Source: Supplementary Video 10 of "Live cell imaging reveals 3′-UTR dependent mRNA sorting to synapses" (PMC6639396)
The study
The authors film reporter mRNAs in dendrites of living cultured rat hippocampal neurons, with and without the Rgs4 3′-UTR, and test how this sequence, neuronal activity and the RNA-binding protein Staufen2 relate to mRNA transport.

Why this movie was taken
It is an example of two-colour imaging of RNA and synapses together. A 15 days in vitro neuron was cotransfected with a LacZ reporter mRNA carrying MS2 stem-loops and the Rgs4 3′-UTR, an MS2 coat protein fused to GFP that binds the stem-loops (green, RNA granules), and PSD-95-TagRFPt (magenta, excitatory postsynaptic sites). No drug treatment is mentioned. Spinning disk microscope, 63x objective, 36 °C, single panel. Green arrowheads mark reporter RNA and magenta arrowheads a PSD-95 cluster; the legend mentions one granule, but two green arrowheads are drawn. The printed clock runs from 0 to 29.196 s over 143 frames, about 0.2 s apart; the channels are taken about 80 ms apart. Scale bar 10 µm. The direction of the cell body is not stated.

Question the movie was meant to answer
How do reporter RNA granules behave over time in the dendrite, and where are they relative to PSD-95 clusters?

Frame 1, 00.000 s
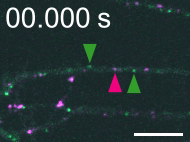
These are dendrites of a living hippocampal neuron, mature enough at 15 days in vitro to carry many excitatory synapses. In neurons generally, some mRNAs are packed with RNA-binding proteins into granules. Motors haul these along microtubules in both directions, with pauses, and local translation can then supply protein near synapses. Here the coat protein-GFP binds the stem-loops of the LacZ reporter, so its puncta report RNA carrying the Rgs4 3′-UTR, while PSD-95 marks the postsynaptic scaffold. The movie asks whether granules travel, stop or turn back, and whether they do so near PSD-95.

At the start, RNA is already out in the dendrites as discrete granules, over a faint haze along the shafts that is probably mostly unbound coat protein. In the central dendrite the two marked granules lie about 9 µm apart. The marked PSD-95 cluster sits between them, roughly 5 µm from one and 4 µm from the other, so neither is at that synapse. Elsewhere, some granules already abut PSD-95, as farther along the same shaft, although adjacency at this resolution does not prove docking. Bright PSD-95 clusters beside the shafts may sit in spine heads. One frame cannot tell which granules are moving, or which direction leads to the soma.

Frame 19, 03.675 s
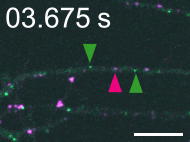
Both marked granules are essentially stationary over these 3.7 s. The one nearer the marked PSD-95 cluster shifts about 0.3 µm away from it within the first second, then holds near there, still about 4 µm from that cluster. The other marked granule stays in place, about 5 µm away on the opposite side. In neurons generally, a motor-driven run at around 1 µm/s would have covered several micrometres in this time, so neither granule is making a sustained run.

The small shift could be a brief motor pull or constrained diffusion, and it is too short to tell which. Probably the granules are tethered to the cytoskeleton, or their motors are disengaged or in balance. Because both pause on shaft stretches away from the marked PSD-95 cluster, a pause alone does not indicate capture at that synapse. The PSD-95 clusters also keep their places, as expected of anchored scaffolds, so they serve as fixed landmarks against which to judge any later granule movement.

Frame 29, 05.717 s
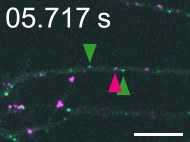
The reporter RNA granule nearer the marked PSD-95 cluster has switched from pausing to a fast run toward that cluster. It holds still until about 5.1 s, then covers roughly 2.4 µm along the shaft in about 0.6 s, averaging near 4 µm/s. It is now about 1.7 µm from the cluster, so it is approaching but not yet alongside.

Such a long, one-way displacement fits motor transport on microtubules far better than diffusion of a large RNA-protein particle. Probably a motor already on the granule engaged, or a tether let go. Dendritic microtubules have mixed polarity, so direction alone would not separate kinesin from dynein, even if the soma's position were known.

The other marked granule stays about 5 µm beyond the cluster, and PSD-95 clusters keep their places. The shaft as a whole is therefore not sliding, and release from the pause is specific to one granule. Whether the synapse attracts it cannot be judged yet.

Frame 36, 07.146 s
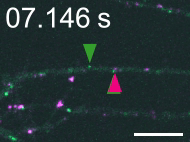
The running reporter RNA granule has reached the marked PSD-95 cluster, halted beside it, and then begun to creep past. It keeps roughly 3 µm/s until about 6.1 s, then stops within a single frame interval, about 0.3 µm short of the cluster along the shaft and 0.4 µm to one side. It holds there for about 0.4 s, then moves on in the same direction at about 1 µm/s, ending about 0.4 µm beyond the cluster. While the granule is still, the delay between channels adds no error, so the proximity is real, though at this resolution it does not show contact.

Such an abrupt halt fits motor disengagement, engagement of an opposing motor or catching on a tether better than gradually rising drag. Actin or scaffolds near the synapse could supply the tether, but an obstacle on the microtubule could also stop it. The slow advance afterwards argues against firm capture at first contact and leaves open that the granule is only passing.

The other marked granule remains paused about 5 µm away, so the dendrite still holds one parked and one mobile granule.

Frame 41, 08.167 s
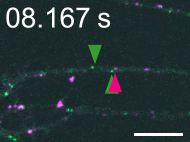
The marked reporter RNA granule that ran to the PSD-95 cluster has crept past it, while the parked granule is now starting to move the opposite way. After about 7.35 s the first granule slips roughly 0.4 µm farther in its original direction, then holds from about 7.8 s, now about 0.7 µm beyond the cluster along the shaft. It is still nearby but less tightly apposed, which weakens the case for firm capture at that spot. Weak tethering, or a motor slowed on a crowded track, probably fits better.

The other granule stays put until about 7.6 s, then advances about 0.6 µm toward the cluster, most of it in the last 0.2 to 0.4 s. It remains about 4.7 µm away. This is probably motor engagement, but so short a step could still be a local fluctuation. Because the PSD-95 clusters stay fixed, the opposed movements cannot come from dendrite drift. If the second granule continues, the same shaft supports transport both ways.

In the neighbouring dendrite, one bright RNA punctum resolves at about 8.2 s into two granules about 0.7 µm apart. Either two unresolved granules have separated or one has split.

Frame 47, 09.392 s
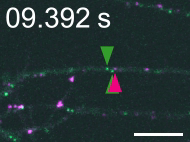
The second marked reporter RNA granule is now in a sustained run toward the marked PSD-95 cluster and the granule parked beside it. It covers about 3 µm in 1.2 s at a fairly steady 2-3 µm/s without a visible pause. It ends about 1.6 µm short of the cluster and about 1 µm from the other granule. The small step seen just before 8.2 s was therefore probably the start of motor transport, not a local fluctuation.

Together with the first granule's earlier run the opposite way, this shows that the same shaft carries this RNA in both directions. That could reflect opposing motors, or one motor type on oppositely oriented microtubules.

The first granule stays put, within about 0.1 µm, still roughly 0.7 µm past the cluster. Its stop now looks like a real pause near the synapse, though not proof of capture there. The two granules remain separate, so whether the runner stops, passes or joins the other is still open.

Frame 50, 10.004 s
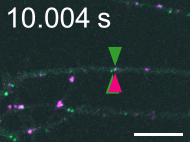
The second marked reporter RNA granule has run past the parked granule and reached the marked PSD-95 cluster, where its signal now overlaps the scaffold. It covers about 1.6 µm in 0.6 s, keeping roughly 2.6 µm/s with no clear slowdown, so motor transport apparently continues beside the other granule. The two RNA signals merge at about 9.6-9.8 s and separate again by 10.0 s. The parked granule remains about 0.7 µm from the cluster.

Swapped identities cannot be strictly excluded while the signals merge. Passing is simpler, because the runner keeps its lateral offset and the parked granule its position. The granules therefore show no lasting fusion, and the parked one does not block the track, perhaps because they use different microtubules or sides of the shaft.

At this speed the channel delay amounts to about 0.2 µm, so close proximity to PSD-95 is credible. One overlapping frame, however, cannot distinguish arrival at the synapse from transit.

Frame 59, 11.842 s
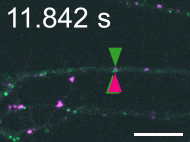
The second marked reporter RNA granule has stopped its run at the marked PSD-95 cluster instead of passing on. It overshoots by about 0.3-0.4 µm until roughly 10.6 s, turns back, and from about 11.2 s stays within roughly 0.1 µm of the cluster along the shaft. The reversal could reflect an opposing motor or recoil of a tether, since so short a step fits either. The other granule remains parked about 0.5 µm away. The two RNA signals now nearly run together just beside the scaffold, so co-confinement is clear but fusion is not.

Two granules that arrived from opposite directions now share this short stretch. That makes a local retention site more plausible than after the first stop alone, although a crowded or obstructed track would do the same, and 0.6 s of holding is brief.

In the neighbouring dendrite, one of two adjacent granules creeps away from its partner by about 0.6 µm, far slower than the runs, perhaps by diffusion or weak motor pulling.

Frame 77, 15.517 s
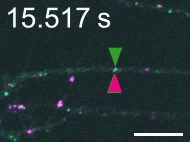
The first marked reporter RNA granule wanders away from the marked PSD-95 cluster and then comes back, while the second stays beside it. After holding about 0.4 µm off until roughly 13.1 s, the first granule steps out to about 0.9 µm by 13.7 s. It then drifts back at about 0.4 µm/s, and by 15.5 s it lies within about 0.2 µm of the cluster, where the two RNA signals can no longer be separated.

Such a slow out-and-back excursion fits diffusion on a loose tether or weak opposing motor pulls better than a run. The second granule has now held for about 4 s, which strengthens the case for local retention. Even so, co-confinement need not mean binding to the synapse, and it need not mean that the granules have fused.

In the neighbouring dendrite, the creeping granule moves about 1 µm farther from its stationary partner, mostly between 14.3 and 14.9 s. That step, near 1 µm/s, makes intermittent motor pulling more likely there.

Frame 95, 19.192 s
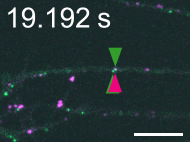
The second marked reporter RNA granule remains held at the marked PSD-95 cluster, while the first again moves a short way off and starts back. The first stays overlapped until about 16.7 s, then separates to roughly 0.8 µm along the shaft by 18.6 s. By 19.2 s it is back to about 0.4 µm, slightly to one side. Renewed separation argues against lasting fusion, and this second slow excursion supports a loose tether or confined diffusion. The second granule has now held for about 8 s, so local retention looks stronger than transit, although a physical link to the synapse remains unproven.

Elsewhere, a granule beside another PSD-95 cluster shifts about 1 µm from one flank to the other between 16.7 and 17.4 s, then holds. That speed suggests a brief motor pull, so a granule near PSD-95 can still be mobile. In the neighbouring dendrite, the creeping granule advances about another 0.5 µm between 16.1 and 16.7 s, then largely pauses, which fits intermittent pulling.

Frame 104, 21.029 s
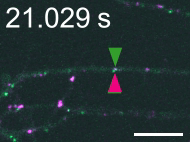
The first marked reporter RNA granule completes its return and settles beside the marked PSD-95 cluster, so both granules are again confined to one spot. It closes the remaining 0.4 µm along the shaft by 19.6 s and stays alongside until about 20.8 s. It keeps a small sideways offset, and by 21.0 s it may be edging out again by 0.2-0.4 µm, which is close to its jitter. Repeated short departures and returns fit a loose tether or a small confining compartment better than renewed transport. The second granule has now held for about 10 s, so retention remains the better reading, though binding to the synapse is still unproven.

Farther along the same shaft, RNA that overlapped another PSD-95 cluster loses its compact peak after about 19.6 s and becomes dimmer and more spread out. Its remaining signal lies toward the flank away from the adjacent granule, which does not brighten. The RNA therefore probably began to slip off that cluster, perhaps also leaving focus, rather than joining its neighbour. In the neighbouring dendrite, the creeping granule stays paused.

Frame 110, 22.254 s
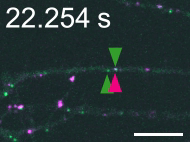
The first marked reporter RNA granule is leaving the marked PSD-95 cluster, while the second stays overlapped with it. The slight edging out at 21.0 s was therefore the start of a departure, not jitter. The granule reaches about 0.8 µm from the cluster by 21.2 s, then moves outward at roughly 0.7 µm/s to about 1.5 µm by 22.3 s, beyond its earlier limit of about 0.9 µm.

This steady one-way movement weakens the earlier reading of a fixed tether or tight confinement for this granule. Probably a motor has re-engaged against drag, or the tether has loosened, though it is still far slower than the first run and could yet turn back. The second granule has now held for about 11 s. Because its neighbour left along the shaft, at least one side of the track is open, so a general blockage is a poorer explanation for its retention. Granules in the neighbouring dendrite stay in place.

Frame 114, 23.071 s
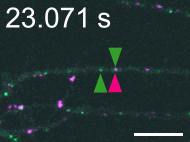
The departing reporter RNA granule has sped up into a directed run away from the marked PSD-95 cluster, while the other granule stays overlapped with that scaffold. It goes from about 1.5 to 3.0 µm away in 0.8 s without turning back. Its average of roughly 1.8 µm/s is more than double its earlier pace, although the individual steps are uneven. Of the explanations offered for its slow departure, motor re-engagement is now clearly favoured, probably with drag or a residual tether giving way at first. Its long stay near the synapse was therefore a reversible pause rather than permanent capture.

The remaining granule has now held for about 12 s, so two granules at one site can behave differently, perhaps because they differ in motor activity or anchoring. Since their signals overlapped earlier, which of the two original granules left is not completely certain. Granules in the neighbouring dendrite and the PSD-95 clusters keep their places, so the run is not shaft drift.

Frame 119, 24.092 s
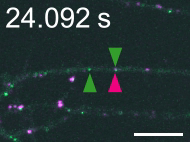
The departing reporter RNA granule keeps running away from the marked PSD-95 cluster, while the other stays overlapped with that scaffold. The runner goes from about 3.0 to 5.2 µm away without reversing. It averages roughly 2.7 µm/s until about 23.7 s, then falls to about 1.5 µm/s. The run is now as fast as the second granule's earlier approach and extends well beyond the former area of confinement. This strengthens motor transport over a stretched tether, whose pull should have slowed or recalled the granule early on.

The late slowdown leaves the granule about 1 µm short of a faint PSD-95 signal. Drag, an opposing motor or approach to another pausing site could each explain that, and two slower steps do not establish a stop.

The remaining granule has now held for about 13 s, so its neighbour's departure did not dislodge it. The two were therefore probably not firmly linked, and retention appears to be set granule by granule rather than for the whole site.

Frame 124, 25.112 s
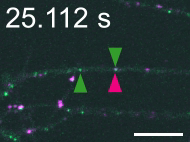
The departing reporter RNA granule keeps running and passes the faint PSD-95 signal ahead of it, so the slowdown before 24.1 s was not the start of a stop there. It goes from about 5.2 to 7.1 µm from the marked cluster in 1.0 s, averaging roughly 1.9 µm/s. The steps are uneven, with the shortest near 24.5 s. The granule overlaps the faint signal at about 24.7-24.9 s and is some 0.7 µm beyond it by 25.1 s. There is no clear reversal.

Irregular but one-way progress fits motor transport against variable drag or brief motor disengagement. Meeting a PSD-95 site is therefore not enough to halt this granule. This faint signal may mark a small or out-of-focus synapse, so weaker local anchoring could also explain the passage.

The other granule stays overlapped with the marked cluster, now for about 14 s, so retention there continues while its former neighbour travels on.

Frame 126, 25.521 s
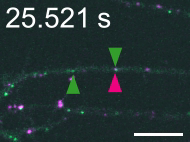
The departing reporter RNA granule has sped up again, so the slower, uneven stretch before 25.1 s was a passing hindrance rather than the end of the run. It covers about 1.4 µm in 0.4 s in two nearly equal steps, averaging roughly 3.4 µm/s. It is now about 8.5 µm from the marked PSD-95 cluster and 2 µm beyond the faint PSD-95 signal. Easier motor stepping, perhaps because drag or an opposing motor let go, would explain this better than a change of cargo, since the granule stays a discrete punctum.

It is now level with a bright PSD-95 cluster about 1.6 µm off the shaft, possibly in a spine head; the arrowhead partly covers that cluster, so its apparent shrinkage is not biological. The granule also meets a faint RNA signal already in the shaft, making the combined signal look elongated. One frame cannot separate overlap from joining, or show whether it stops here.

The other granule remains at the marked cluster.

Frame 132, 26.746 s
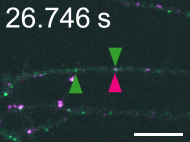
The departing reporter RNA granule has ended its long run and now shuttles back and forth. It stalls until about 25.7 s, about 8.6 µm from the marked PSD-95 cluster, then reverses and covers about 1.8 µm back toward it by 26.3 s, mostly at 3-4 µm/s. It slows and turns beside the faint PSD-95 signal it passed earlier, then retreats about 1.3 µm at roughly 3 µm/s.

Two fast turns fit opposing motors trading control, or switching between oppositely oriented microtubules, better than diffusion or a single tether recoil. The turn near the faint PSD-95 signal may be coincidence, as no dwell follows. The faint RNA signal stays behind as the granule moves away, so their meeting was probably overlap, not joining.

The other granule remains at the marked cluster, now for about 16 s. In the neighbouring dendrite, a different granule glides about 1.3 µm at a steady 1 µm/s, probably slower motor transport.

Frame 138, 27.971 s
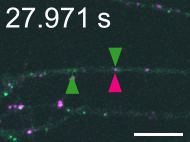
The marked granule that had been shuttling has settled into a near-pause, about 8.2 µm from the marked PSD-95 cluster. Its last outward run continues another 0.6 µm until about 26.95 s. The granule then drifts back only about 0.4 µm over 0.8 s, slow enough for confined diffusion or weak opposing pulls. In the last frame the arrowhead sits between this punctum and a fainter RNA signal about 1.1 µm farther out. That shift is therefore not clear evidence of a jump, and which punctum is being tracked is uncertain.

In the neighbouring dendrite, the gliding granule comes alongside a PSD-95 cluster by about 27.6 s and overlaps it fully only at 28.0 s, too late to separate capture from transit. Farther along the central shaft, one of two granules flanking a PSD-95 cluster moves about 0.8 µm away while its partner stays, again showing granule-by-granule control.

RNA remains at the marked PSD-95 cluster, so retention there continues.

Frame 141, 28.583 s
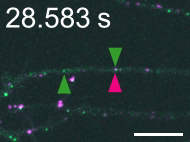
The marked reporter RNA granule has ended its pause and runs outward again, away from the marked PSD-95 cluster. It goes from about 8.3 to 10.5 µm from that cluster in 0.6 s, averaging roughly 3.6 µm/s in steady steps. This fits a motor re-engaging better than confined diffusion, so the near-pause was only a brief break in transport. The granule now passes its earlier turning point and leaves the bright off-shaft PSD-95 cluster behind without a dwell.

It also crosses the fainter RNA signal, and a faint signal remains near that place afterward. Passing is therefore simpler than joining, though swapped identities cannot be excluded while the two overlap. The continuous path makes the nearer punctum at 28.0 s the likely tracked granule.

RNA still overlaps the marked PSD-95 cluster. Retention there has lasted about 18 s while the other granule alternates runs and pauses.

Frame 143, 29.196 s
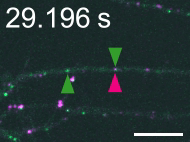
The travelling reporter RNA granule has stopped its outward run and probably begun to turn back. It barely moves until about 28.8 s, near 10.4 µm from the marked PSD-95 cluster, then the tracked signal lies about 0.6 µm closer by 29.2 s, or roughly 1.5 µm/s. A motor reversal is plausible after its earlier turns. However, the fainter RNA signal that lay about 0.9 µm behind it is no longer separate and the final punctum is brighter, so part of the shift may come from the two signals merging. One frame cannot show whether they joined.

At the marked PSD-95 cluster, RNA signal is still clearly above its level before any granule arrived. It looks dim in the last frame, but it dipped as low several times earlier and recovered, so retention has lasted nearly 19 s with no sign of release.

Over the movie, RNA alternated fast bidirectional runs with pauses, staying long near one synapse and passing others. These frames suggest reversible, granule-specific retention, but do not prove synaptic binding or identify the Rgs4 3′-UTR as its cause.

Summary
In dendrites of this neuron, the reporter RNA sits in discrete granules that alternate between pauses and fast runs along the shaft, while PSD-95 scaffolds stay fixed. Runs of 2-4 µm/s probably reflect motors on microtubules; pauses probably reflect tethering, balanced motors or drag. Both marked granules paused until about 5.1 s, on opposite sides of the marked PSD-95 cluster. The first then ran to the cluster, halted abruptly beside it at about 6.1 s, and crept to just past it by about 7.8 s. The second ran from the other side, passed the first without lasting fusion, and reached the cluster at 10.0 s. It overshot, returned, and remained for nearly 19 s, to the end of the movie. The first wandered within about 1 µm, then left from about 21 s, ran past a fainter PSD-95 signal at 24.7-24.9 s, reversed twice near 26 s, paused, and ran again to about 10 µm away.

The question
Granules switch between rest and bidirectional runs, and can pause beside PSD-95 or pass it. Alternating runs and rests are also known for endogenous β-actin mRNA in hippocampal dendrites (PMC5783941). At 0 s both marked granules lie 4-5 µm from the marked cluster. By 9.392 s one is parked near it while the other approaches. At 21.029 s both lie at or beside it; at 25.112 s one remains while the other is 7 µm away. The movie answers clearly for how these two granules behave, allowing for possible swapped identities when signals overlapped. It answers only partly for the relation to synapses: proximity is clear, but docking is not resolved. The study's Video 9 likewise shows a granule run to a PSD-95 cluster, overshoot, return and stay, but both movies were chosen as examples. One neuron without a control reporter cannot show a role for the Rgs4 3′-UTR.

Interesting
1. The first granule paused near the synapse for about 15 s, then left in its original direction. Its motor bias may survive a pause. Confidence is low, given one case, possible identity swaps, later reversals, and a report that β-actin mRNA runs keep no memory of the previous run's direction (PMC5783941). Photoactivating single granules and comparing entry with exit direction would test this.

2. Two granules at one PSD-95 site behaved differently: one stayed, one left. Retention may depend on granule composition or motors more than on the site. The difference is fairly certain, the cause a guess. Co-imaging Staufen2 or motor adaptors, while measuring dwell with actin disrupted and at randomised PSD-95 positions, could separate granule, anchoring and chance effects.

3. In the neighbouring dendrite, granules crept or glided at about 1 µm/s or less, slower than the marked runs, and one overlapped PSD-95 fully from about 28.0 s to the end. Different motors or drag could explain this. Confidence is low with so few granules. Tracking many and inhibiting kinesin or dynein acutely would test it.

